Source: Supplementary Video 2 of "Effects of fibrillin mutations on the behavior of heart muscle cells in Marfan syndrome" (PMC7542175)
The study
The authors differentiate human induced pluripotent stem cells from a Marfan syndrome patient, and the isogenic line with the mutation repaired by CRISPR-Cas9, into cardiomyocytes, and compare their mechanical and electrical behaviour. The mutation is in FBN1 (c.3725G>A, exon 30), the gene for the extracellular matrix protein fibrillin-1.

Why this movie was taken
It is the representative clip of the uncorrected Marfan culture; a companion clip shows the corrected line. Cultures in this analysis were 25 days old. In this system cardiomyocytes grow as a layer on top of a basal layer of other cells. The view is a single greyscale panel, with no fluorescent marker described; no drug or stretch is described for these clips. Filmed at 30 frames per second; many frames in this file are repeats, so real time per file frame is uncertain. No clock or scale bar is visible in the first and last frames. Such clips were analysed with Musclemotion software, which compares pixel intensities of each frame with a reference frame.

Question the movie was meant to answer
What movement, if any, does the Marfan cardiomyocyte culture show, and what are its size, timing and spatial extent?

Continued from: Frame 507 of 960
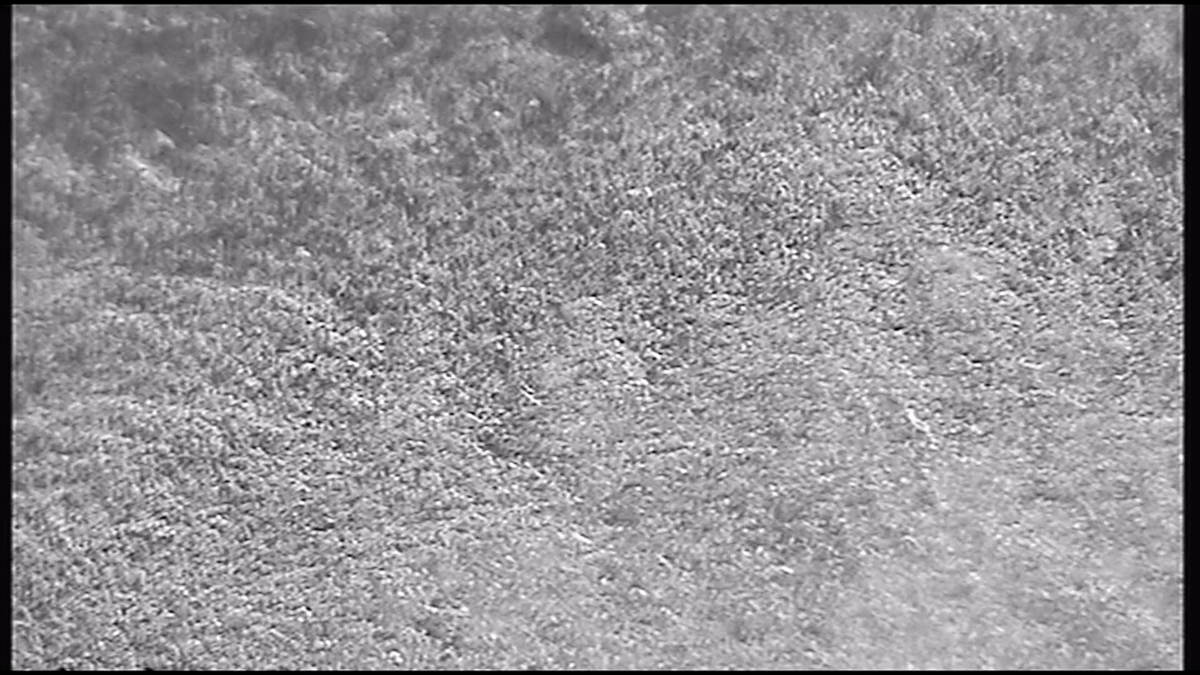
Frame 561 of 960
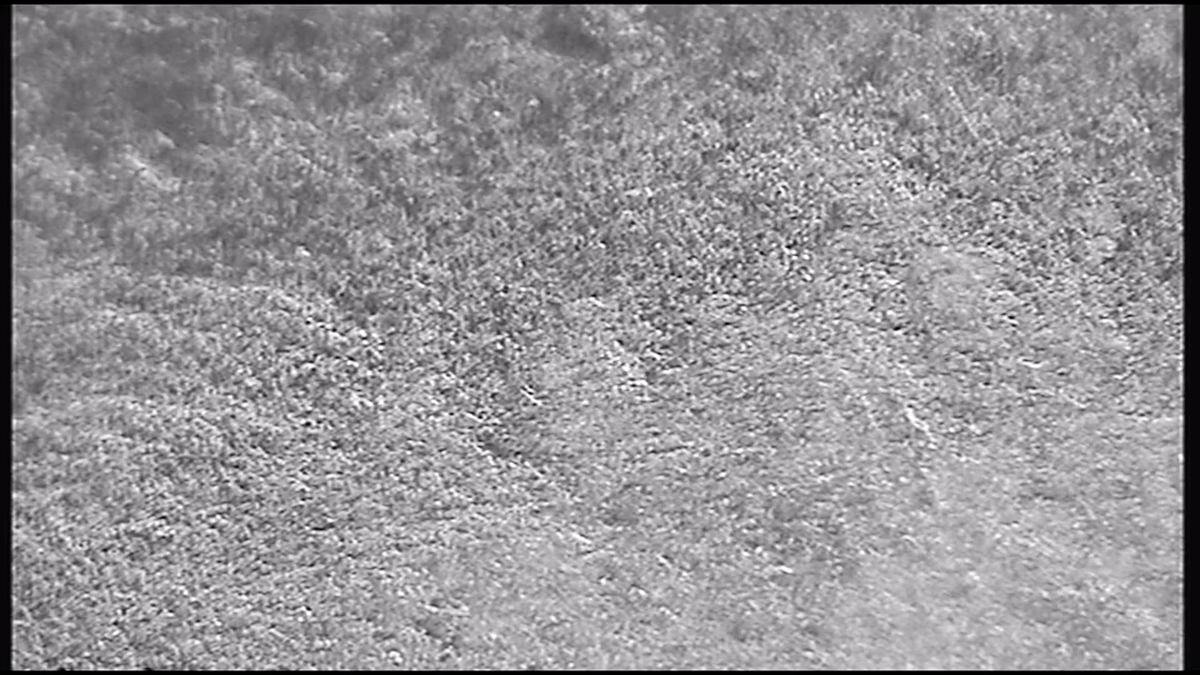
The Marfan sheet completes one contraction, rests, and enters the next by the current frame. The first beat is furthest displaced near frame 511 and has relaxed by about frame 519. The layer stays still until about frame 555, when the early pull begins again. In the current frame the coarse granular cells and the smooth patch are already moving together, the dark seams between them soften, and the patch looks rounder. The strand is reversing, while the far granular end has hardly begun to swing.

The same order of events recurs at the same place: cells around the coarse-smooth border shorten earlier than those at the granular end. A fixed order from beat to beat is expected if one group keeps leading and the others follow by conduction, or if the groups differ consistently in how quickly calcium release leads to force. In a healthy-donor type of stem-cell cardiomyocyte sheet, contraction can begin at several places even though excitation spreads in one direction (PMC7511828), so mechanical order alone does not locate the pacemaker.

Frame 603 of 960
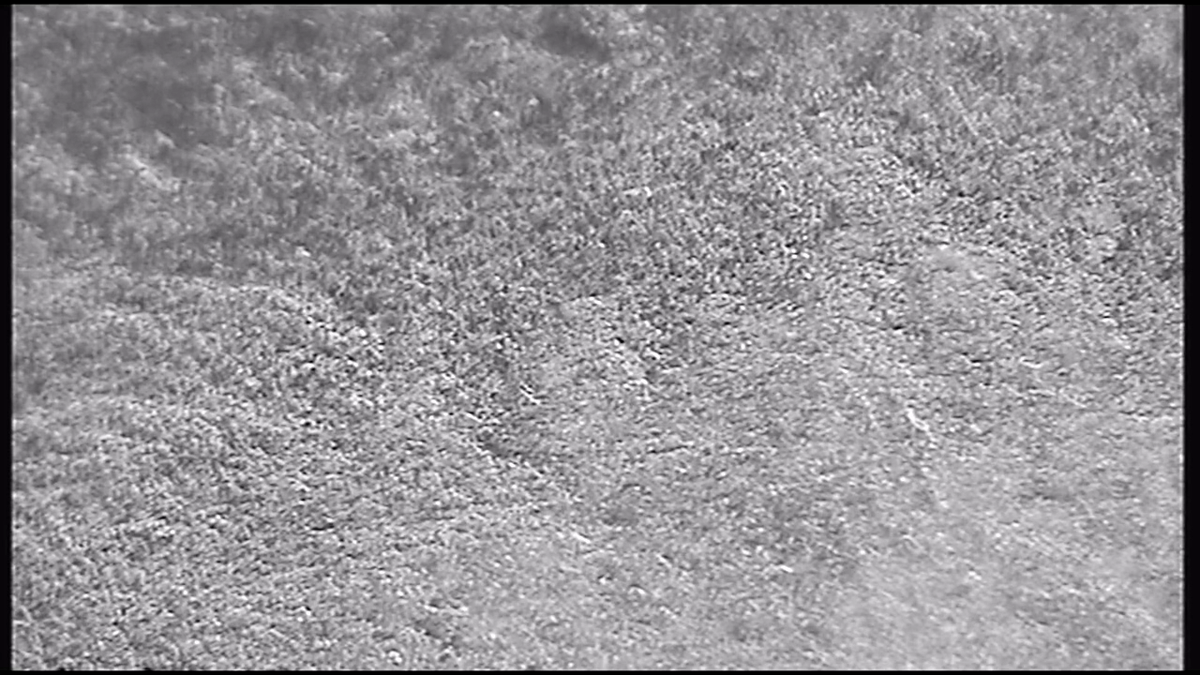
The cardiomyocytes finish the contraction that was starting, relax, and rest. The layer is furthest displaced near frames 563 to 565, the granular end arriving last, and most of the return is complete by about frame 571. The smooth patch regains its crisp upper edge and the strand comes back to its former place as the cells around them recoil.

The return takes about a quarter of a second at the nominal rate, and a small residue fades more slowly afterward. This two-part recovery suits rapid calcium removal followed by viscous settling of the attached layer, although a late fraction of relaxing cells would look similar. The second half of the interval, about a second, is quiet, with all regions at their usual resting positions. Contractions therefore occupy only a small part of each cycle, leaving a long diastole in which calcium stores can refill.

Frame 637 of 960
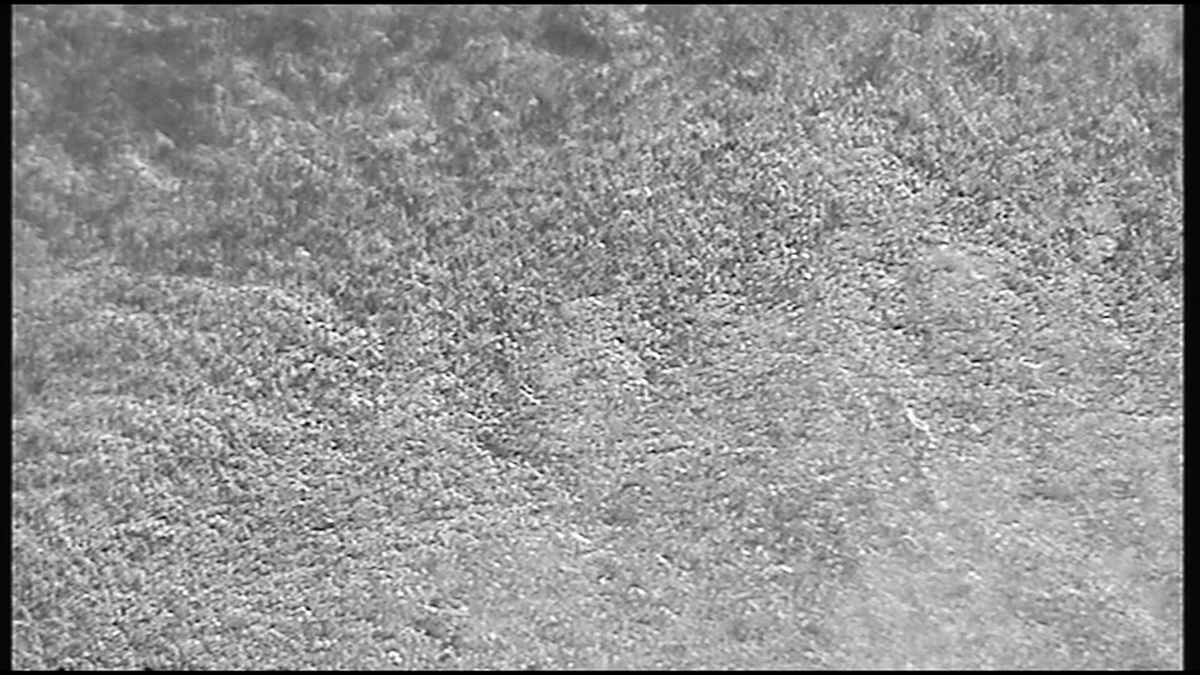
The cardiomyocytes contract once more in this interval and are resting again in the current frame. The early pull toward the smoother end starts near frame 609, the main swing follows at about frame 615, and the layer is furthest displaced near frame 617, with recoil largely complete by frame 625. The smooth patch, its dark seams and the strand all move and return; the slightly softer grain in the current frame is separate from this and carries no pull.

The beat comes 52 frames after the previous one, close to the usual spacing of about 1.8 seconds at the nominal rate. Its size is also unchanged. Such steadiness indicates that the pacemaking cells reach threshold at nearly the same time in every cycle and that the sheet answers each discharge. The cells around the patch still swing before the far granular end, which trails by a fraction of a tenth of a second. Regular firing with small movement is therefore a stable state of this culture so far, and the clip gives no sign of arrhythmia.

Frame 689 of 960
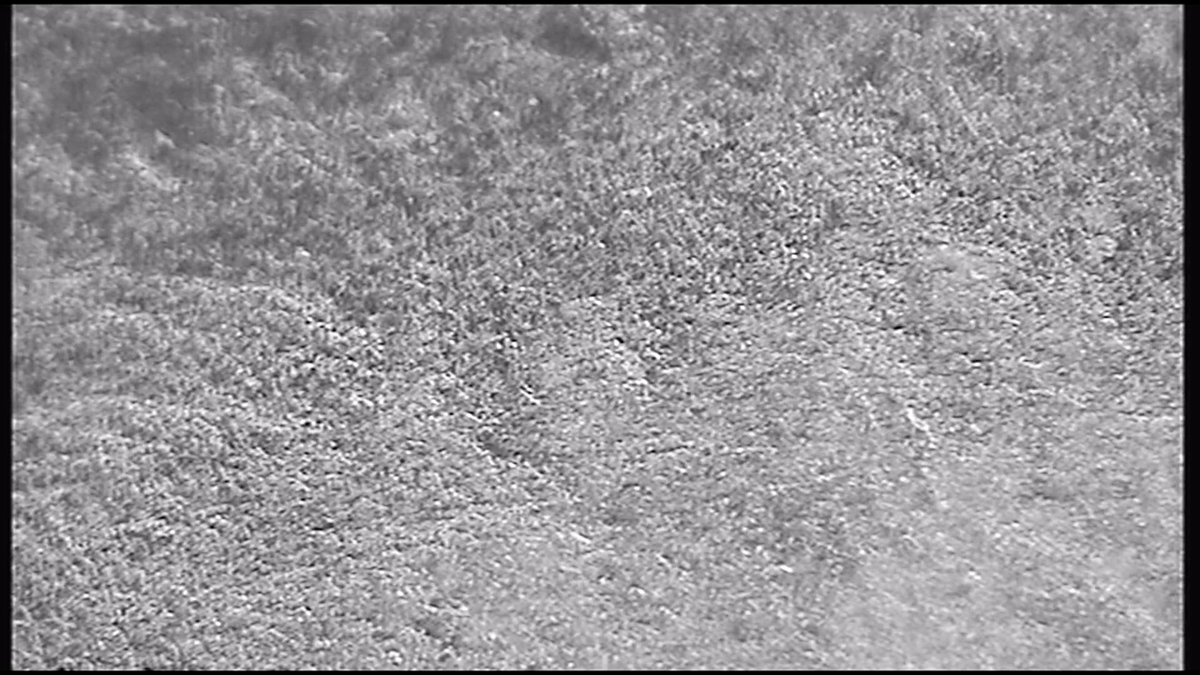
The Marfan cardiomyocytes beat once midway through this interval, reaching their furthest point near frame 673, and are relaxed again in the current frame. The early pull toward the smoother end begins near frame 663 and the opposing swing at about frame 669. The coarse cells close on the smooth patch by the usual 2.5%, and the strand and seams shift and return.

The interval since the previous beat is about 56 frames, so slow regular pacemaking continues, with variation of only a few per cent. Because both the shortening around the patch and the size of the early pull are the same as in previous cycles, the order in which the regions shorten also appears stable. The cells near the patch still lead the far granular end slightly. The movement remains small, but this cannot be read directly as weak force: the sheet is anchored, and cells that shorten out of step partly stretch each other.

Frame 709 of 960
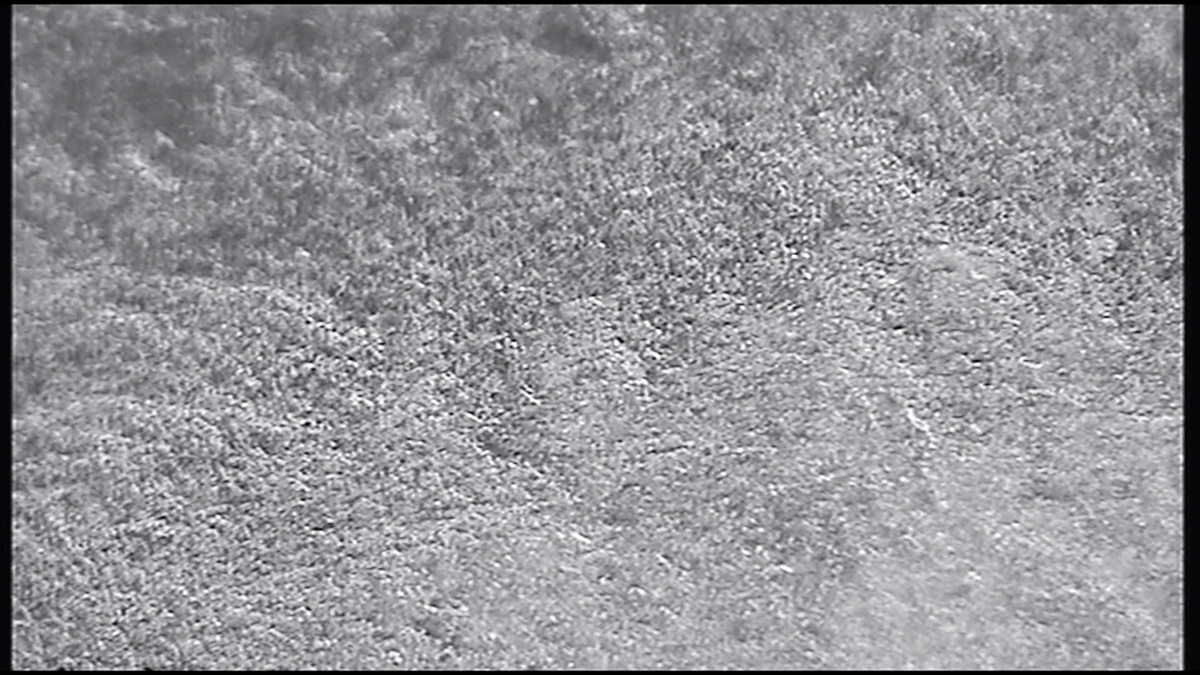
The Marfan cardiomyocytes remain at rest over this short interval, in the quiet phase that follows the last beat. The small bright body and the pale ridge below it keep their spacing, and the patch, strand and granular cells hold the same positions as in earlier rests. The slightly softer grain in the current frame comes without movement and is not evidence of shortening.

The interval lasts about two-thirds of a second at the nominal rate, well inside the pauses of about 1.8 seconds from beat to beat seen so far. The cells are probably in diastole with low calcium, while the pacemaking group depolarises slowly toward its next discharge. Subthreshold electrical activity would be invisible in this unlabelled view, as would steady tension held by the attached layer.

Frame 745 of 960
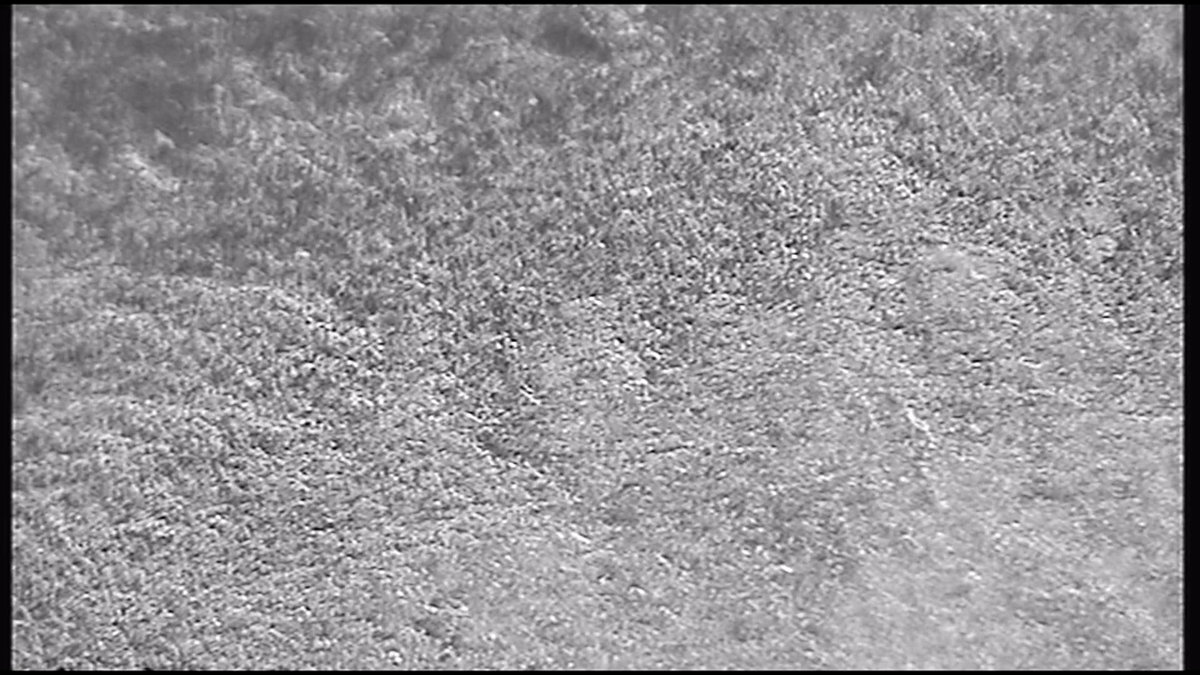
The Marfan cardiomyocytes beat again in this interval, near frame 729, but the order of contraction across the sheet has changed. Until now the cells around the smooth patch swung slightly before the far granular end. This time the granular end turns first, at about frame 725, while the patch, the strand and the smoother end are still being drawn the other way. They follow one sampled step later, and the granular end also relaxes first. By the current frame the layer is at rest.

The beat arrives on time, 56 frames after the last one, so the rhythm itself is undisturbed. The early pull toward the smoother end is weaker than before, by roughly 40%. Together these changes suggest that cells toward the granular end are now activated earlier relative to the smoother end, leaving less time for the leading group to stretch a relaxed sheet. A shift of the leading pacemaker site would do this; such translocations are a recognised feature of cardiomyocyte cultures (PMC9135279). A changed delay between excitation and force in one region is another possibility, and one beat cannot decide.

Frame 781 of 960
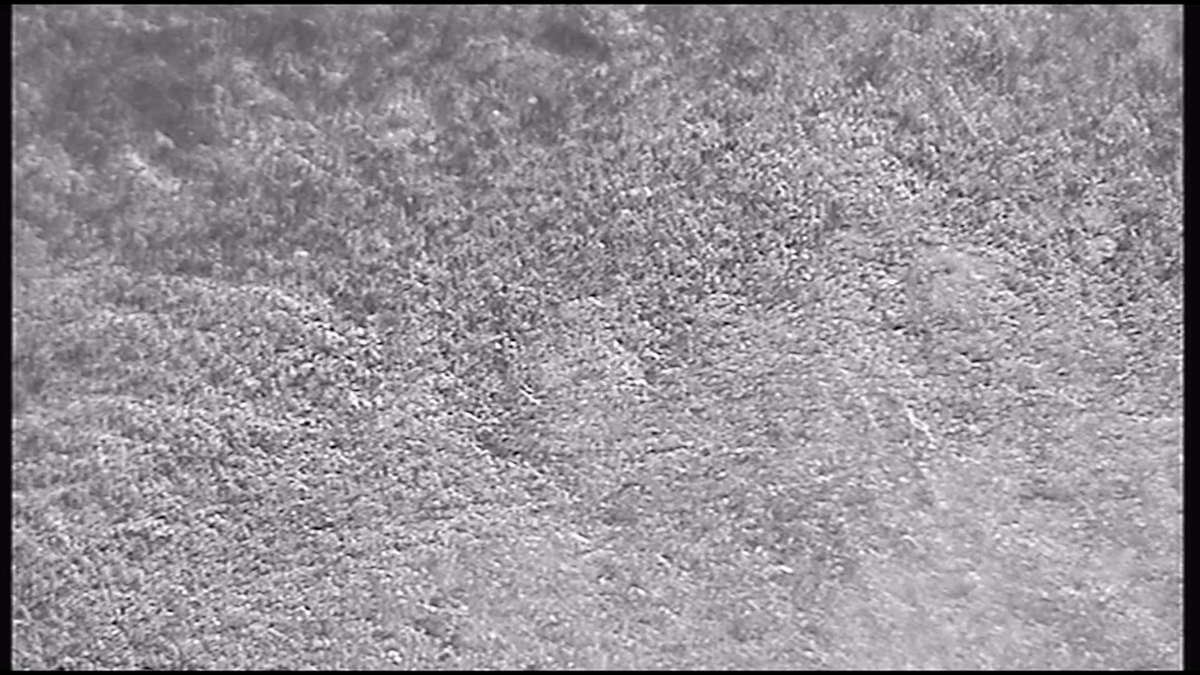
The cardiomyocytes begin another contraction in the current frame, after a rest that fills most of this interval. The new order holds: the far granular end and the middle of the layer have already swung by half or more of their usual distance, the coarse cells and the smooth patch are only starting, and the smoother end is still displaced by the early pull. As the granular cells move, the pale ridge loses some of its distinctness and the seams around the patch soften.

The beat comes about 54 frames after the previous one, so pacing continues at about 1.8 seconds per cycle at the nominal rate. Two beats in succession led by the granular end make a chance variation less likely and favour a lasting shift in where the sheet is activated first. The shift could arise without any outside stimulus, because spontaneously active groups compete and whichever reaches threshold soonest captures the others through gap junctions. Motion cannot show the electrical wave, so this remains a probable reading.

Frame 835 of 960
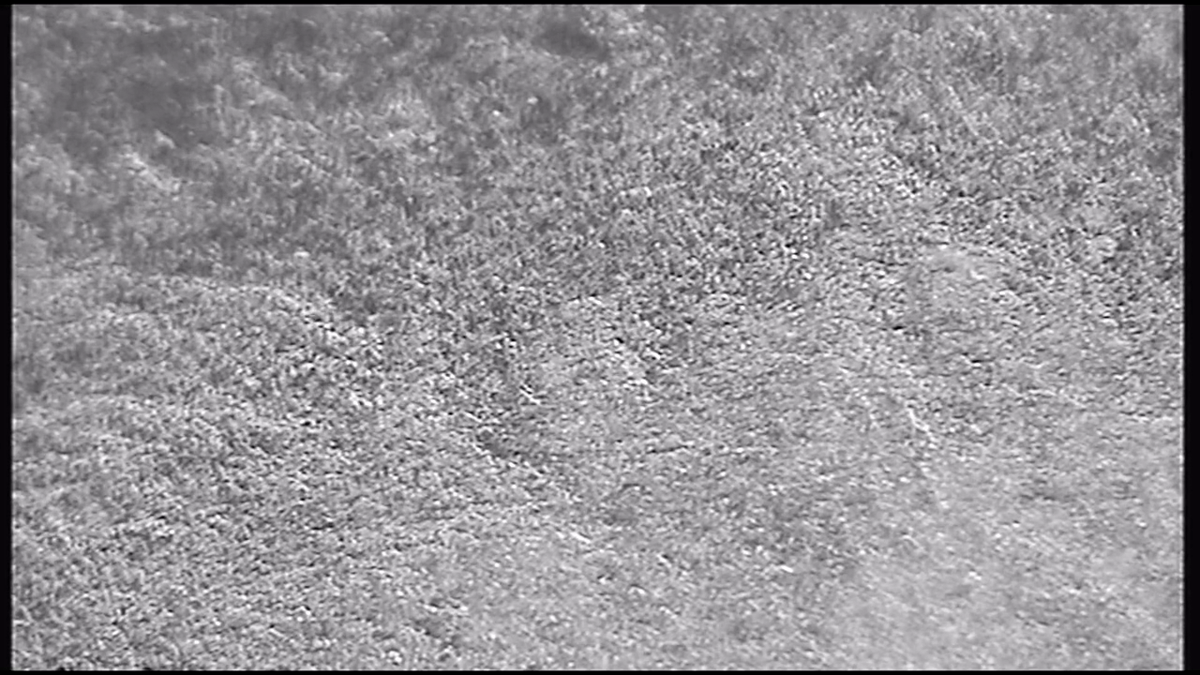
The cardiomyocytes complete their contraction, relax, and rest, and another beat is beginning in the current frame. The layer is furthest displaced near frames 783 to 785 and has recoiled by about frame 793. The pale ridge and the dark seam beneath the smooth patch become distinct again as the cells return, and all regions then hold their usual resting places until shortly before the current frame.

The return takes about a quarter of a second at the nominal rate, much as in earlier beats, so calcium removal and elastic recoil have not visibly slowed. In the current frame the far granular end is already moving in the main direction, while the patch, the strand and the smoother end are still being pulled the opposite way. Some of the sheet is thus contracting while the rest yields or is held by another early-shortening group. This is the third beat in succession led by the granular end, which supports a sustained change in the sheet's activation order with no change in its pace.

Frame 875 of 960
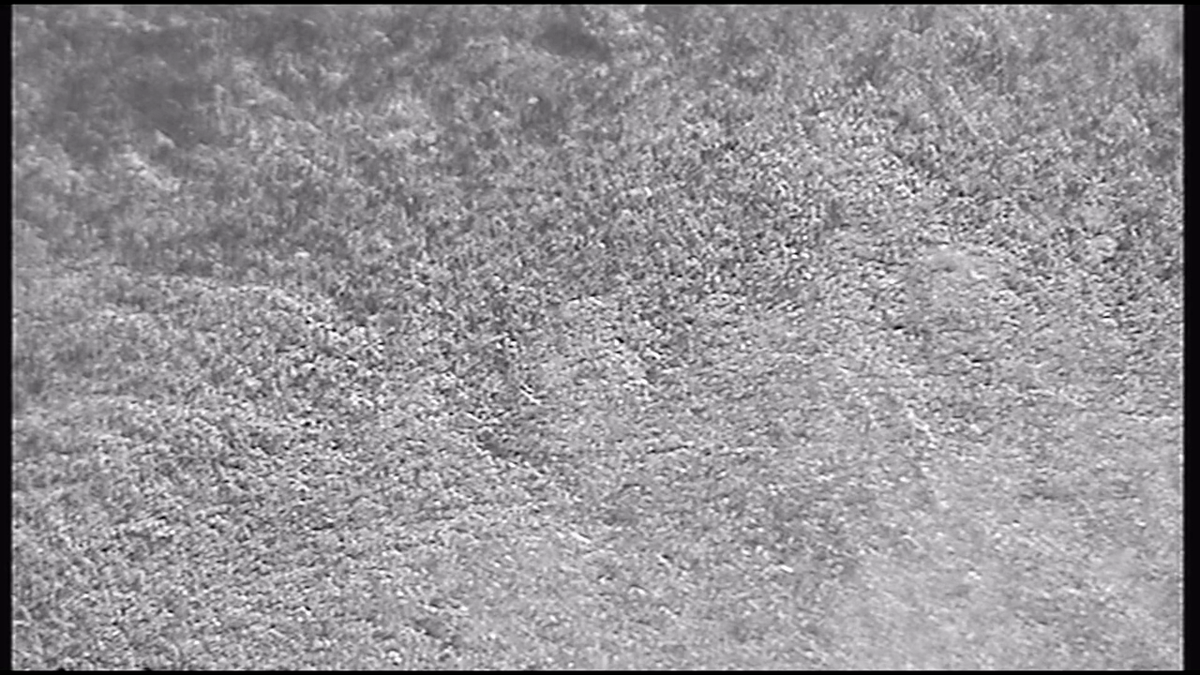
The Marfan sheet contracts early in this interval, relaxes by about frame 849, and rests. The far granular end reaches its furthest point near frame 837, the middle of the layer at about 839 and the smooth patch at about 841, so the contraction now crosses the view from the granular side. The granular end is also well on its way back while the patch is still near its height. The dark seams soften and the patch looks paler during this time because its cells are displaced.

The beat comes 56 frames after the one before, at the same pace as ever. Its early pull toward the smoother end is now only about a quarter of what it was through most of the clip, and the main movement is smaller, most clearly at the smoother end. As the activation order shifts, fewer cells shorten at the same instant, and late cells are held or stretched by those already relaxing. That would reduce net movement without any loss of force per cell, although a decline in contractility cannot be excluded.

